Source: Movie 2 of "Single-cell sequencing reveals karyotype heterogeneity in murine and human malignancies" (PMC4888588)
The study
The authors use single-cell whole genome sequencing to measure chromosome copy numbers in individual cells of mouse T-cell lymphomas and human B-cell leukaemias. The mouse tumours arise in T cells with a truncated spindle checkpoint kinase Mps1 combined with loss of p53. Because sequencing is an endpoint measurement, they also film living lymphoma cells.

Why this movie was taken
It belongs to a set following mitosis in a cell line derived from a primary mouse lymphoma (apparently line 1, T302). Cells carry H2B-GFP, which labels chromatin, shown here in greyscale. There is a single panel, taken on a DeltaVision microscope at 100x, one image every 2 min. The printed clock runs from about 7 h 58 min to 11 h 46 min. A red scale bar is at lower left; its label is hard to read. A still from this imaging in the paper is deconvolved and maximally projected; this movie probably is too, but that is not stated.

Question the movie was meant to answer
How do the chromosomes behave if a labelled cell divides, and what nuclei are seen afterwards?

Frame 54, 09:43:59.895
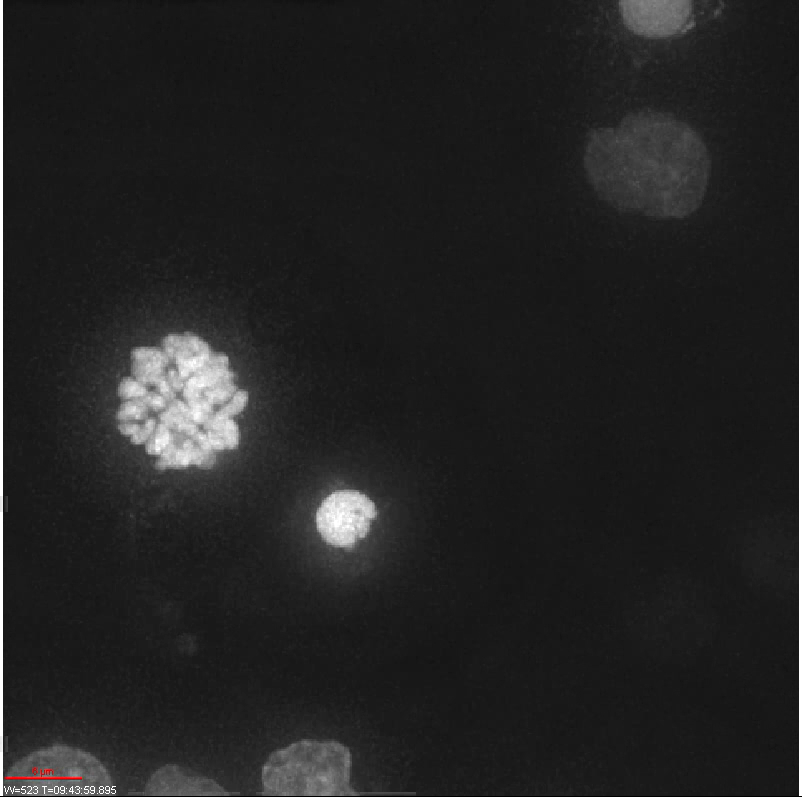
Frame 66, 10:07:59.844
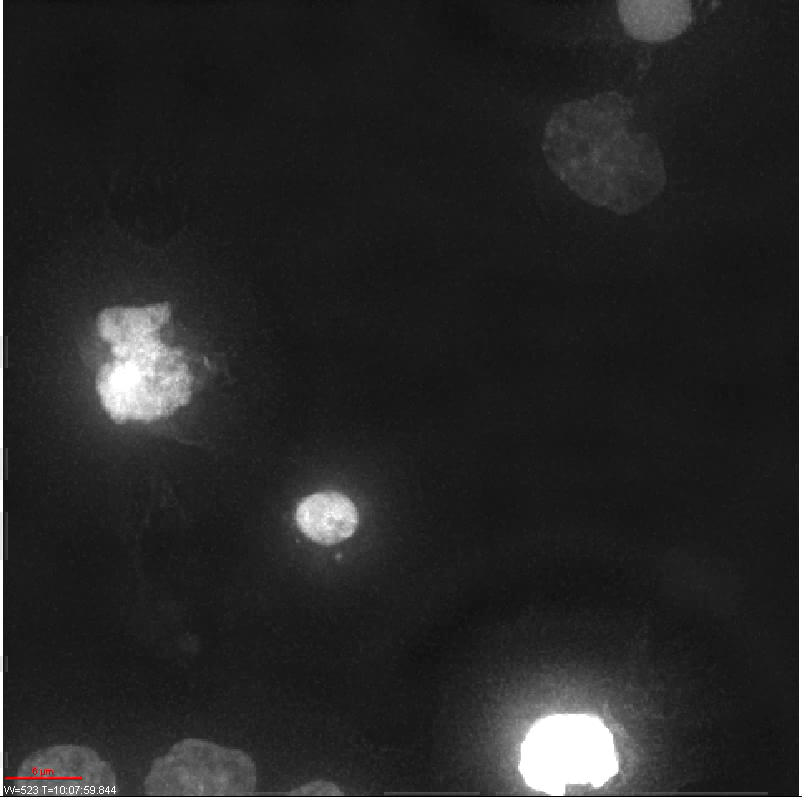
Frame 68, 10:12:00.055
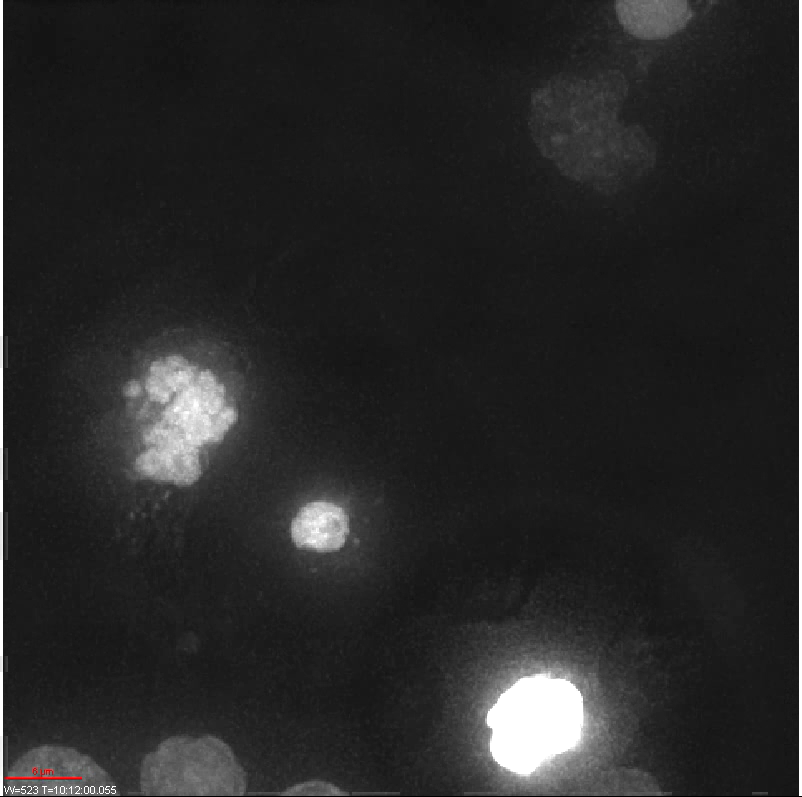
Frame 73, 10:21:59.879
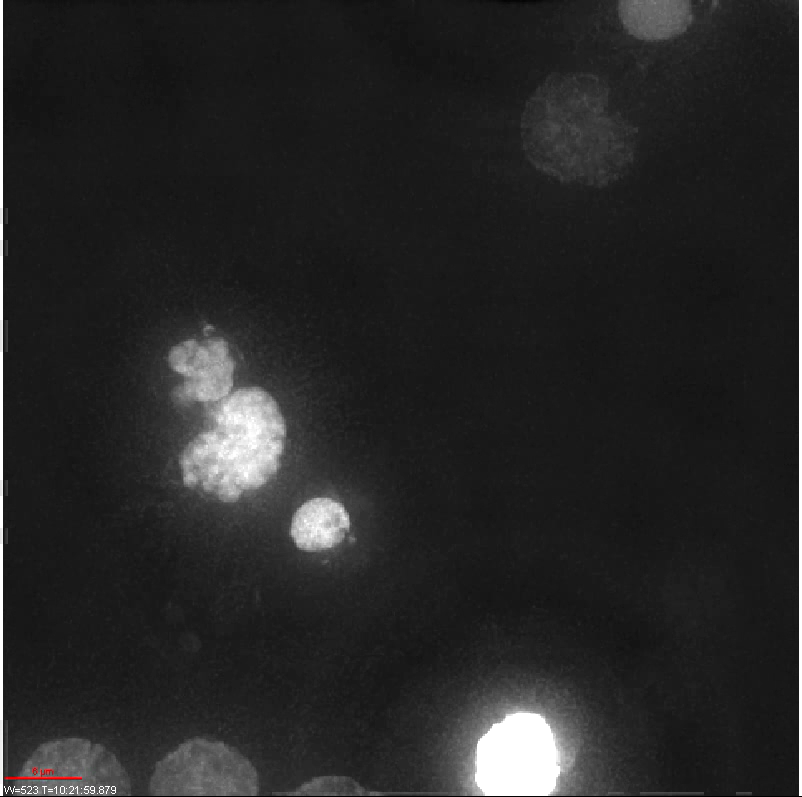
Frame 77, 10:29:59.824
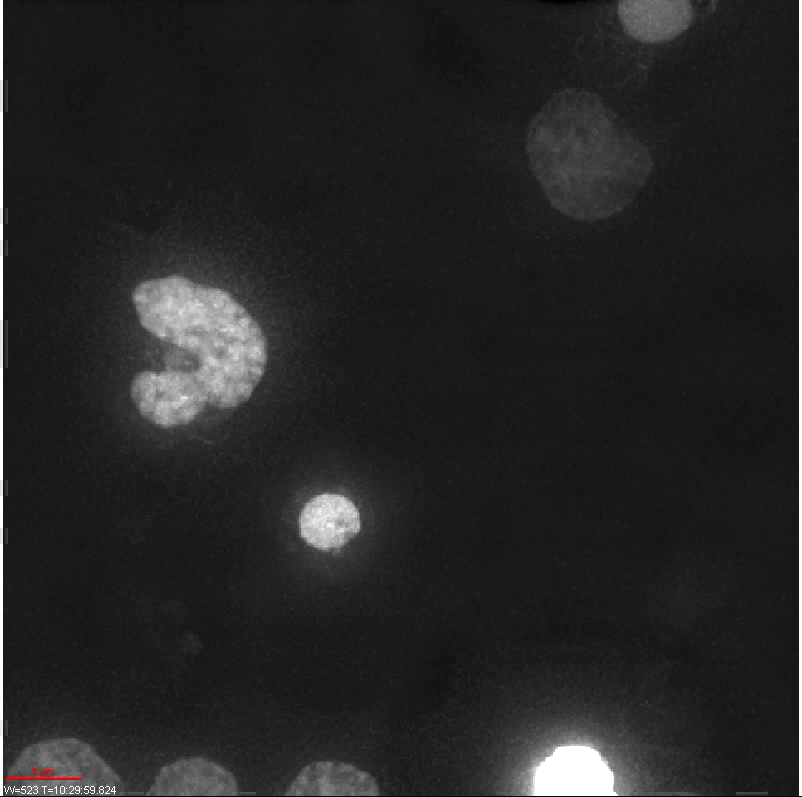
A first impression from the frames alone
Chromosomes appear to be pulled apart incompletely into three sets during exit, as in a failed multipolar anaphase rather than simple slippage. Seen: the array changes from knobbly arms around a dense core (10:00) to a large mass with a smaller, flat-topped lobe on a neck (10:08), then to three broad lobes joined at the centre (10:14). Two unequal bodies follow by 10:22. Known: in slippage, chromosomes usually decondense without organised separation, often into one multilobed nucleus, whereas a multipolar spindle drags groups toward several poles. Inference: the flat-topped lobe could be the poleward face of a small chromosome set. If so, anaphase force was applied for several minutes, and the sets were then left joined or partly rejoined. A three-way partition in which two sets share one envelope would link the lobes to the final large-and-small pair. This offers a route from a checkpoint-impaired cell to combined genome doubling and unequal nuclei.

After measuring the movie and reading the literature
Tumour cell exits mitosis without clear chromosome separation
In the one mouse lymphoma cell filmed here (1 of 1), the chromosomes clump and become lobed on leaving mitosis without a clear gap ever opening between sets, and the result is one large and one small nucleus with roughly 80% and 20% of the DNA signal; what causes the lobes is untested.

What cannot be tested comes first: with chromatin label and projections only, spindle shape, furrowing and sister separation are unknown. Everything below concerns one cell.

The shapes the first reader described exist. After about 1.5 h with condensed chromosomes, ending as a rosette, the chromatin bends (frame 60), tightens, shows a flat-topped lobe on a neck (frame 66), looks three-lobed in frames 67 and 69, and becomes two unequal bodies by frame 73. Additional file 14 is a longer record of the same cell: it confirms the shapes but is not a replicate.

Were chromosome sets pulled apart? The measurements do not support it. Between frames 58 and 64 projected chromatin shrinks from about 75 to 47 square micrometres and its RMS radius from 3.4 to 2.75 micrometres. The deepest dip in any projection stays at 0.75-0.99 of the smaller peak in frames 61-72. In Additional file 11 the same measure falls from 0.89 to 0.01 within two 1-min frames, with sets 8.0-9.5 micrometres apart. Metaphase is a round rosette, not a Y.

Several results go against this reading. In Additional file 13 a slower anaphase keeps its sets touching for minutes with a dip of 0.43-0.62; frame 73 here, at 0.60, falls in that range. Frame 74 counts as three-lobed at all three thresholds, frame 69 at two and frame 67 at one, whereas 0 of 30 daughter masks from the two controls do; 5 of 30 are two-lobed. Frames 65, 66, 68, 75 and 76 give one body. Masked signal drops by about a third in some frames, so shares are approximate. The minor share is 0.16-0.31 while joined and 0.18-0.21 once separate.

I favour failed separation followed by deformation of one clumped mass (about 60%). Faint rounded outlines in frames 63-72 suggest surface bulging, but bulging as the cause is untested. A lopsided bipolar anaphase (18%) or multipolar attempt (15%) remains possible.

The nuclei stay together and appear to die together from about 16:48, roughly 6.7 h after exit. A shared cell is inferred. The source paper captions this movie 'tetraploidisation' and reports death of such cells at 4-11 h (n = 7), with no multipolar class in Fig. 4e. Nearest published case: condensed chromosomes failing to separate, giving irregular nuclei, in ovarian cancer organoids. What is left as new is a single example in another cell type, so interest is low.

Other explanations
1. Failed multipolar anaphase (first reader): ~15%. For: three blobs in fr 67, 69 and 74, spacing 4-6 um, a persistent minor share. Against: no gap, three lobes not stable from frame to frame, metaphase is a round rosette face-on at fr 52-57 (aspect 1.05-1.24) with no Y shape. Decisive test (tubulin, centrosomes) cannot be run.

2. Lopsided or blocked bipolar anaphase with failed cytokinesis: ~18%. For: stable two-body outcome near 80/20, flat-topped lobe at fr 66, and Control 2 shows touching, slow anaphase in this line. Against: valley 0.75-0.99 through fr 72 is shallower than Control 2; clean separation only at fr 78; bodies touch again at fr 94. Decisive test (membrane, spindle label) cannot be run.

3. Projection or rolling of an ordinary lobed nucleus: ~7%. For: large shape changes between frames; 5 of 30 control daughter masks are also two-lobed in most settings (all in Additional file 11). Against: none of the 30 is three-lobed in most settings, and a separate second nucleus results.

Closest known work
Nearest: PMC9957731 (passages opened), restitution multipolar endomitosis: condensed chromosomes fail to separate and give pleomorphic nuclei, filmed with H2B-mCherry in ovarian cancer organoids. Same: failed separation, irregular nuclei, no division. Differs: giant cells, other tissue. Left as new: only one example in a mouse T-cell lymphoma line, with an approximate 80/20 pair of nuclei.

PMC2719800 (opened): multipolar segregation is rare, but 40-67% of such CIN cells fail cytokinesis; supports rival 1 in principle.

PMC4808040 (opened): MPS1 depletion gives aborted divisions with one duplicated-genome daughter; same kinase and outcome.

PMC2289843 (opened): multipolar H2B-GFP divisions whose sets truly separate.

PMC5438690 (opened): daughters separate, then rejoin into one cell; here no clear separation came first.

PMC6721694 (opened): slippage, cytokinesis failure and fusion as routes to polyploid cells after heat.

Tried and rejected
- First extent measurement included the nearby apoptotic body in several frames (false RMS near 6 um); repeated with it excluded.
- Lobe counting by watershed depends on threshold and smoothing; used only as a range.
- Cell outlines by gain and log contrast: faint rounded outlines are seen, a furrow is not resolvable.
- Lobe fractions not read as chromosome counts.
- Additional file 14 not counted as a second example; same cell.
- My earlier statement that control nuclei rarely show two lobes was too strong: 5 of 30 daughter masks do. Corrected.
- My earlier statement that fr 74 is three-lobed only at some thresholds was wrong: it is at all three. Corrected.

